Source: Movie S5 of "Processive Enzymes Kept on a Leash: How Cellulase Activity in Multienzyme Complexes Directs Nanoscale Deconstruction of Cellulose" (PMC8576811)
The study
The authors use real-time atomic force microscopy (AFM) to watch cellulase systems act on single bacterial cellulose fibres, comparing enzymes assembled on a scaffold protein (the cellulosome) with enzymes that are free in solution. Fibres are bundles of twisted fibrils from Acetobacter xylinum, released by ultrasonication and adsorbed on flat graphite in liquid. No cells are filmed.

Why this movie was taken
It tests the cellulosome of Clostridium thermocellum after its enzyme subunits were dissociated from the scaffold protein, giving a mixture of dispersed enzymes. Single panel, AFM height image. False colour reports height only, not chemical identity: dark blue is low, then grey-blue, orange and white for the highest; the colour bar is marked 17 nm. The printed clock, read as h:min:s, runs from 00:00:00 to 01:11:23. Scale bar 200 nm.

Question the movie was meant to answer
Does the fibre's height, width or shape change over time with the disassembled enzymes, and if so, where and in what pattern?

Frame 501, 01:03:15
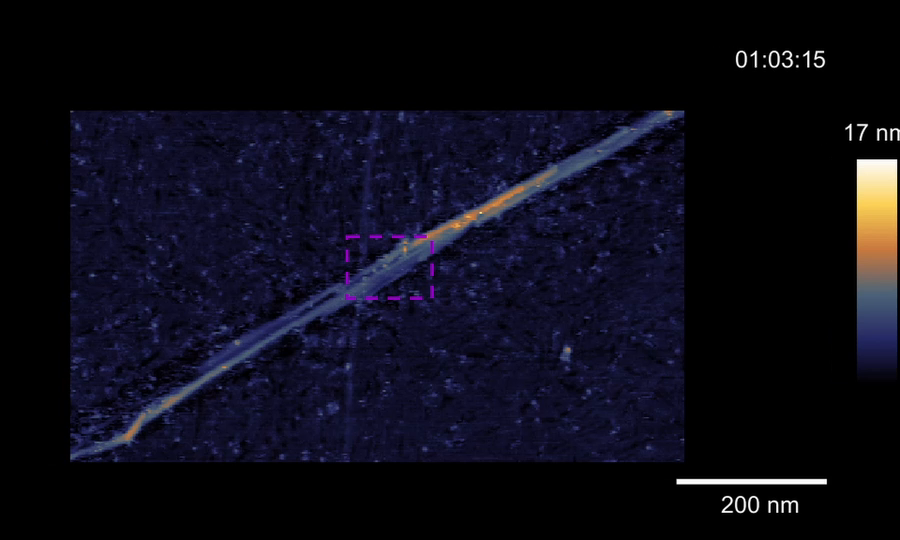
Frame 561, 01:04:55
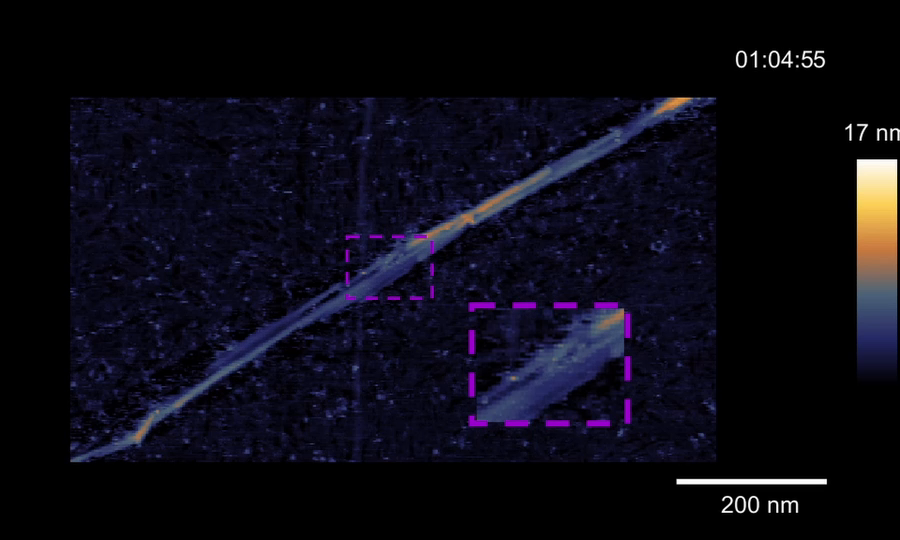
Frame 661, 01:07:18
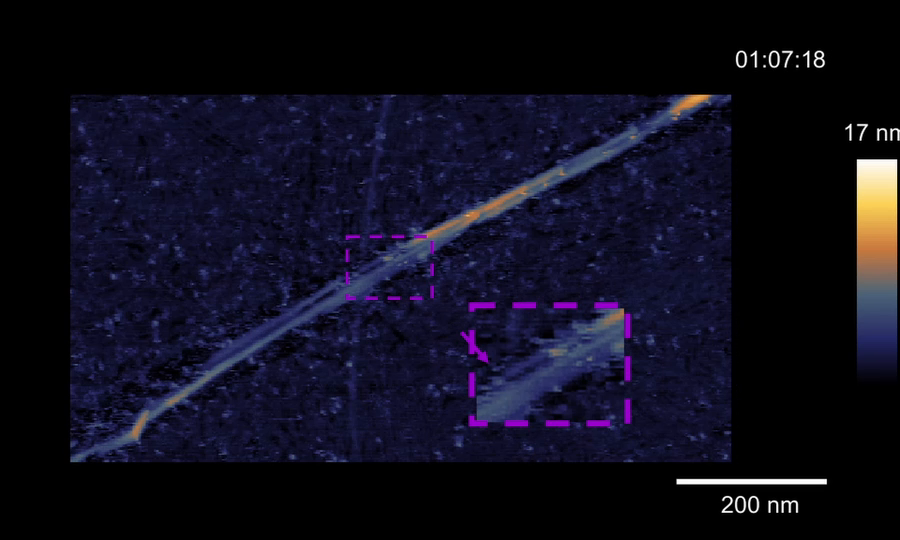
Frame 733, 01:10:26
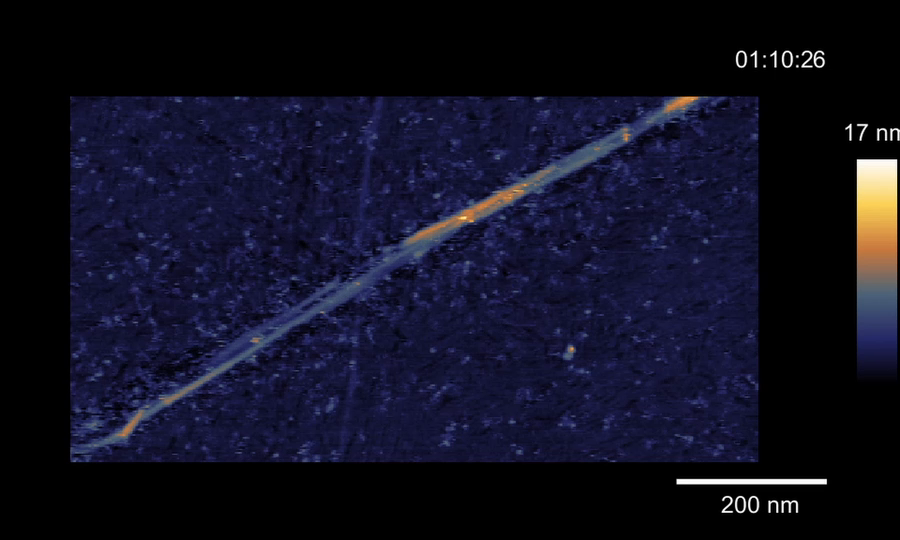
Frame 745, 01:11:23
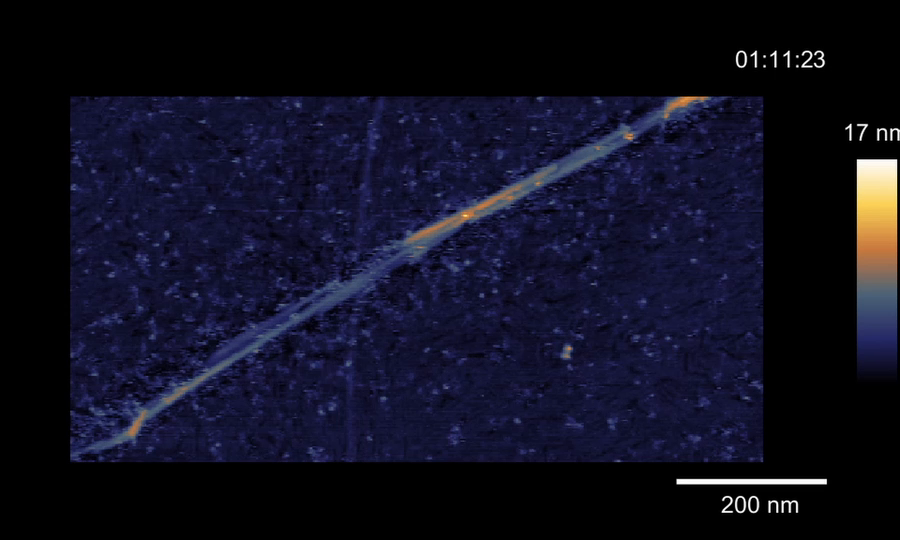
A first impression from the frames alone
Two edge strands of the same bundle are lost in opposite directions at similar speed, within about 2.5 minutes. Seen: from 01:05:52 to 01:06:50 the loss along one edge steps about 55 nm away from the ridge. From 01:07:18 to 01:08:16 the ragged end on the other edge moves about 45-50 nm toward the ridge. Both go at about 0.8-1 nm/s and leave a lasting loss. Known: chains in native cellulose I run parallel within a crystal, processive exoglucanases have an end preference, and C. thermocellum makes both reducing-end (Cel48S) and non-reducing-end enzymes. Inference: either exoglucanases of both polarities act side by side, or the bundle contains fibrils of opposite polarity and one enzyme type follows each. For a free mixture this could be a readout of polarity on single fibrils. The authors' arrows mark the sites; the polarity reading is mine. Tip peeling of loose strands is the main alternative.

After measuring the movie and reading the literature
Two frayed cellulose edges lost, directions not proven
In one place on one fibre, both loose edges of a cellulose bundle lost material within minutes in a free enzyme mixture, but the height data do not show the two losses running in opposite directions, and the paper already reports opposite-direction strand loss at earlier and clearer places on this same fibre.

The polarity claim needs two opposed fronts, a scan-direction check, and fibrils of known polarity. The last two could not be tested, and the first came out against the claim on one of two edges and unresolved on the other.

Cellulose chains have two different ends, and exoglucanases prefer one. If neighbouring strands were eaten in opposite directions, that could reveal that they point opposite ways. The first reader proposed this for two edges of a frayed twist late in this movie: one event on one fibre.

The loss is real on 2 of 2 edges. After converting colour to height and straightening the fibre, both edges beside the bright ridge lose 1 to 1.5 nm and do not recover.

The opposed directions are shown on 0 of 2 edges. Images come about 29 s apart, so each front is three points. The quoted distances and speeds, about 50 nm at 0.8 to 0.9 nm/s, are what the authors' hand-placed arrows give. On the lower edge, loss away from the ridge, all at once or toward it fit almost equally well; resampling leans toward 'away' (65% and 97%) and a bright particle steps that way once, so the claim may be right there. On the upper edge, a toward-ridge front at the claimed speed matched the data in 0 of 300 simulations, simultaneous loss in 9%, loss away from the ridge in 95%. Most upper loss came before the upper arrows begin. The order of change also runs away from the ridge, but one alignment was simulated and the window was chosen afterwards, so I do not claim a reversed front.

Opposite-direction loss does occur earlier in this movie. By eye, a fibril end retreats about 45 nm away from the ridge between 15:55 and 16:48, and the upper tip withdraws about 60 nm toward the ridge between 20:28 and 25:04. The authors show these in Figure 4A,B and write that direction changes between fibrils of one fibre. For fungal enzymes they show that it persists without the nonreducing-end enzyme Cel6A, and so attribute it to fibril orientation. The late event is arrowed and captioned as a single fibril.

The best account is ordinary ablation of loosened surface strands by free cellulases, possibly tip-assisted, with direction unresolved. Cause is inferred, not seen. Enzyme-free fibres are reported unchanged, but frayed ones were not tested. The polarity idea is already published by these authors, and this event adds no evidence to it.

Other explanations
1. Tip sweeping or displacement of loose strands as main cause, about 0.13. For: streaky edges, scan-to-scan distortion (fitted slope 0.53 to 0.605), near-simultaneous upper loss. Against: enzyme-free fibres reported unchanged. No trace/retrace available.
2. Both edges eroding the same way, away from the ridge, about 0.08. For: upper change-point order and fits, lower fits weakly. Against: simultaneous loss is not excluded (9%), alignment error could produce the order, window post hoc.
3. Two true opposite fronts on antiparallel fibrils, about 0.06. For: the paper finds mixed orientation on other fibrils and with Cel7A+Cel7B lacking Cel6A the direction change persists; the bright particle step on the lower edge. Against: 0 of 300 simulated toward-ridge fronts match the upper edge.
4. Exoglucanases of both end preferences on parallel fibrils, about 0.03. Possible chemically (established knowledge); no enzyme identity or polarity marker here, and the Cel6A omission shows it is not needed, in the fungal system.

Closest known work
Nearest: PMC8576811 (opened, source): same phenomenon, movie and polarity reading, plus a purified-enzyme test; what is left is only the pairing in time of two late edges, without established directions.
PMC8390518 (opened at passages): single TrCel7A molecules move 39 nm on average at 3.2 nm/s at 21 C and it cites 0.25-7 nm/s elsewhere, so the arrow speed is not diagnostic. Different enzyme; no fibril polarity in the passages read.
PMC13010264 (opened at passages): same group, cellulases peel and shorten surface material, disassembled subunits adsorb reversibly. No direction pairing in the passages read.
PMC5815216 and PMC4276861: search listing only, not opened.

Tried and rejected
Whole-image Fourier registration gave erratic shifts up to 60 px and was dropped. Fixed-threshold edge positions jittered by several nm and were replaced by flank heights. A first front fit returned no output and was rewritten. Two alignments were kept; they disagree on how strongly the lower edge favours an away slope (65% against 97%). The lower flank at s=+15..+30 rose by about 1.35 nm late, unexplained: added material or alignment. The clear case was read by eye and not put through the front fit, so the fit's power rests on injected fronts only.

